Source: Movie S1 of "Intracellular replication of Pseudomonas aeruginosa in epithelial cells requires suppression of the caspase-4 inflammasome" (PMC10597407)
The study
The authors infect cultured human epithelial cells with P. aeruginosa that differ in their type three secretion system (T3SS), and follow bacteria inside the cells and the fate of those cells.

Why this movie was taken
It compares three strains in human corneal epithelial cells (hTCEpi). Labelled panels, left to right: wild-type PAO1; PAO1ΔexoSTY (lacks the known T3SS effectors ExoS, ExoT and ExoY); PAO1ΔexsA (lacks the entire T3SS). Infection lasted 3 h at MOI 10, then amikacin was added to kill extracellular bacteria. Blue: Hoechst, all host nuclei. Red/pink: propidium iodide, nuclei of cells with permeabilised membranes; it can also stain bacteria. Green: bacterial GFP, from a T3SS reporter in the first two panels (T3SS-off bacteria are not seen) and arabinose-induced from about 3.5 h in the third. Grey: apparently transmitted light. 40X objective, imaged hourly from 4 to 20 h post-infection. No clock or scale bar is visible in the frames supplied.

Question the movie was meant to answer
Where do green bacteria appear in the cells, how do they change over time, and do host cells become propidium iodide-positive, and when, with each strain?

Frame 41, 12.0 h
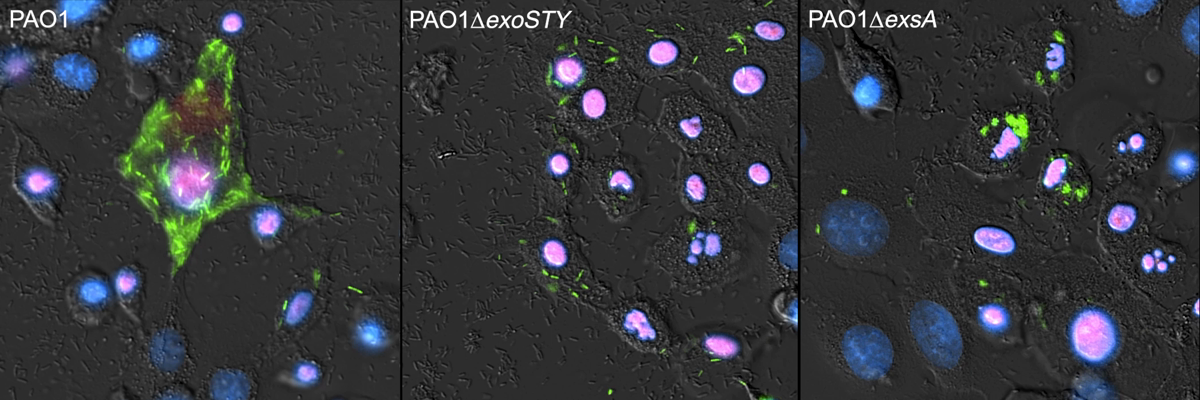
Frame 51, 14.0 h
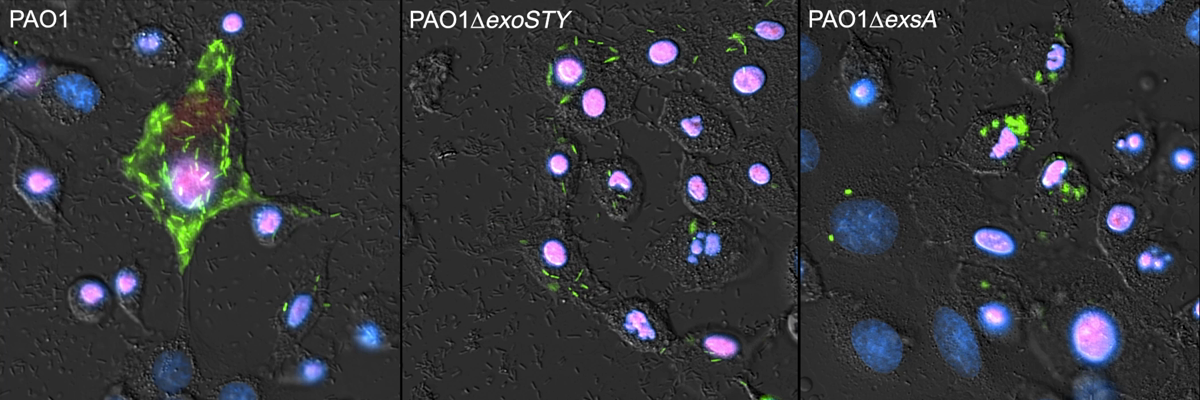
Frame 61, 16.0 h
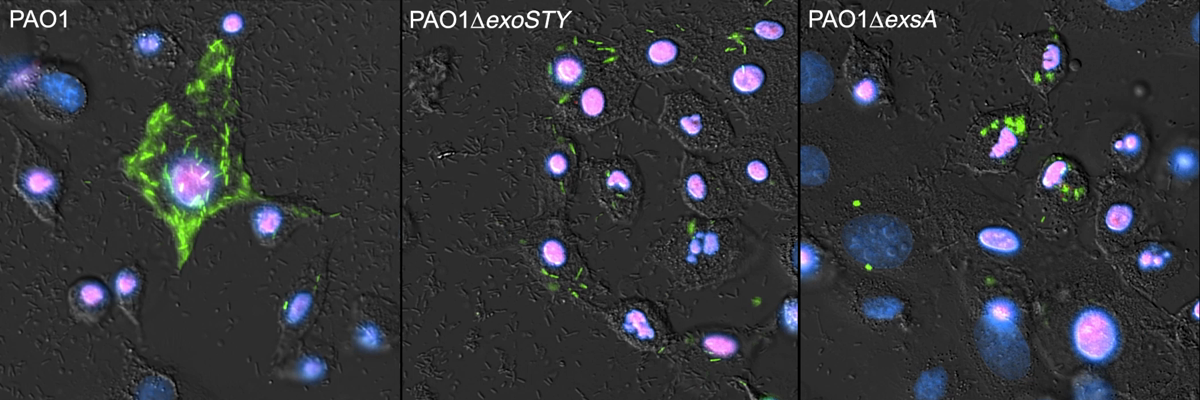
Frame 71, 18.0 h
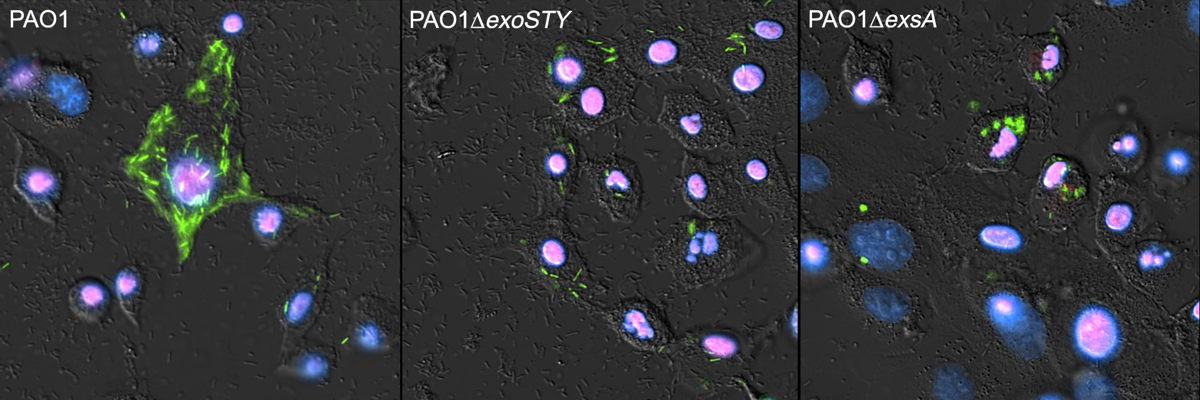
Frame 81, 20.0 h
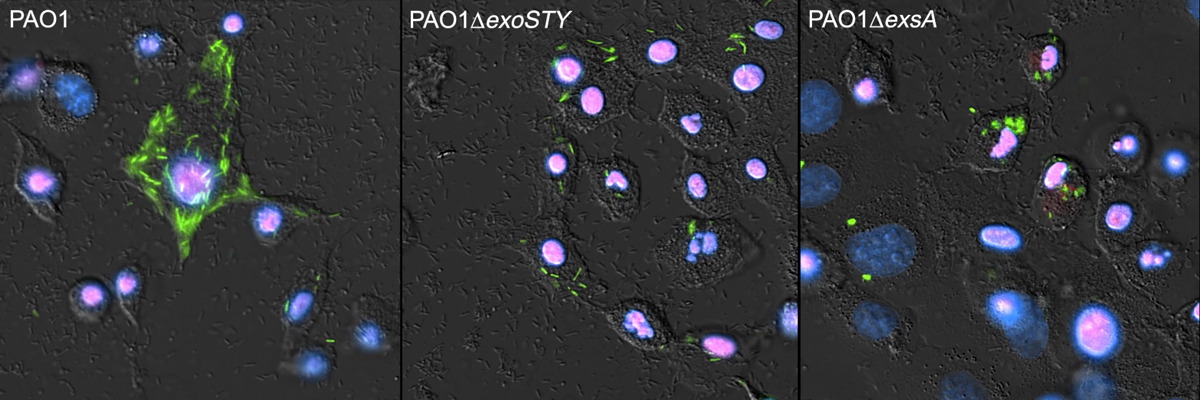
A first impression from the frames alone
Clustered ΔexsA bacteria keep GFP for hours after host lysis, and PI-positive specks appear late. Seen: these hosts are PI-positive by 10-11 h, yet the clusters keep their shape and most of their GFP. Reddish specks become clear among the bacteria of the second host only around 18-20 h, roughly 7 h after it became permeable, while its GFP thins. Established: amikacin should reach the cytosol of a permeable cell. Inference: a surviving vacuole membrane may shield bacteria after the host dies, or slow-growing bacteria may tolerate the drug. Stable GFP in already dead bacteria is the simpler alternative.

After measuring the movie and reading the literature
Dead host cells hold glowing bacteria for hours
In three infected corneal cells that become leaky, the vacuole-bound bacteria keep part of their green label for eight hours or more, and in one of them a red death dye later replaces it, which the source paper already reports and shows for that same cell.

Corneal cells carrying P. aeruginosa without a type three secretion system hold the bacteria in vacuoles, and most eventually lyse in medium with amikacin and propidium iodide (PI). The first reader noticed that bacteria stay green for hours after lysis and that red specks appear late.

No movie here measures bacterial viability, vacuole integrity or drug entry, so the cause is untested. What is seen is real. In three of three loaded hosts the nucleus turns PI-positive at 10-12 h, GFP peaks by then, and 56%, 37% and 57% of the peak remains at 20 h. The clusters hold their shape. Compact red specks are clear in one of the three hosts: faint from about 12 h, jumping at 18 h. Of the strong red pixels, 82% lie where green had been and none are green at 18-19 h. Random shifts of the mask usually give 18%, but 36 of 638 do as well as the data, so by itself the overlap is suggestive. The paper's own single-cell panel supports bacterial bodies. A diffuse red haze is separate, also occurs in the wild-type panel, and may be host RNA.

The simplest account is stable GFP in arrested or dead bacteria whose envelopes fail later. One wild-type host with dispersed bacteria keeps 57% of its GFP, and the effector-mutant panel 66%, so retention need not mean a vacuole shield. Evidence against a simple reading also exists. In Movie S2 GFP rises by a median 1.76-fold in the first hour after PI in five hosts. A looser track puts the peak anywhere from five hours before to two hours after PI in six hosts, and apparently live hosts fade as well, although that track misses many PI-positive nuclei. I therefore cannot say that host lysis stops GFP gain, and a vacuole shield or drug-tolerant survivors stay open.

Retention repeats in Movie S2 in six of six tracked hosts. One host there has red bacteria and one green neighbour does not. HeLa cells in Movie S3 could not be used.

The paper already states that, hours after host death, PI in bacterial bodies replaces GFP, citing Fig. 2C and this movie; Fig. 2C is the same cell. The group's earlier paper says amikacin kills bacteria once the host membrane fails. All six figures and the supplement text were checked; none plots bacteria after host death. What remains is a lag in one cell and its contrast with a neighbour, so interest is low.

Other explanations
(1) Surviving vacuole membrane shields live bacteria: about 15%. For: ΔexsA bacteria stay in vacuoles, host 1 never reddens in 10 h, GFP rises for an hour after PI in Movie S2, and vacuolar bacteria tolerate ofloxacin (PMC9765609). Against: similar GFP retention in the PAO1 host, no later growth seen in the three main hosts. (2) Drug-tolerant, non-growing live bacteria: about 15%; stable GFP cannot tell these from dead bodies. (3) Specks are host RNA or debris: about 15%. For: the position test is only 1 in 18 against shifts; diffuse red haze exists in the same cell, as a transient patch in the PAO1 host at 9-15 h, and by eye in a Movie S2 host with almost no GFP. Against: compact specks at former GFP sites, and Fig. 2C. This is the likely source of the haze. (4) Bleaching or focus: may add to the fading; live-host peaks at similar hours fit this or falling expression. It does not explain new red in one host beside a flat one. Rivals overlap and need not sum to 100%.

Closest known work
PMC10597407 (opened; source): same cell and same statement; does not quantify the lag, the host-to-host difference or the haze. PMC8853526 (opened, passages): same assay; bacteria are killed by amikacin when the host membrane fails; about effectors, not PI uptake by ΔexsA bacteria. PMC9765609 (opened, passages): vacuolar and ΔexsA bacteria persist and tolerate ofloxacin; a host-permeant drug, and the passages read do not cover bacteria after host lysis. PMC9948977 (preprint) and PMC3776860: seen in search, not opened. Left as new: only numbers for the lag in one cell and the contrast with a neighbour.

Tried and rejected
I withdrew my earlier claim that host permeabilisation halts GFP gain: Movie S2 does not support it. The red channel alone is dominated by transmitted light and green spill. Movie S2 tracking gave few usable hosts (5 and 1); a looser pass gave 15 and 20 GFP hosts but unreliable PI calls. A box on the GFP-poor haze host was misplaced and found no red, so that example rests on the eye. The lower-left live host is two small moving spots, useless as a fading control.

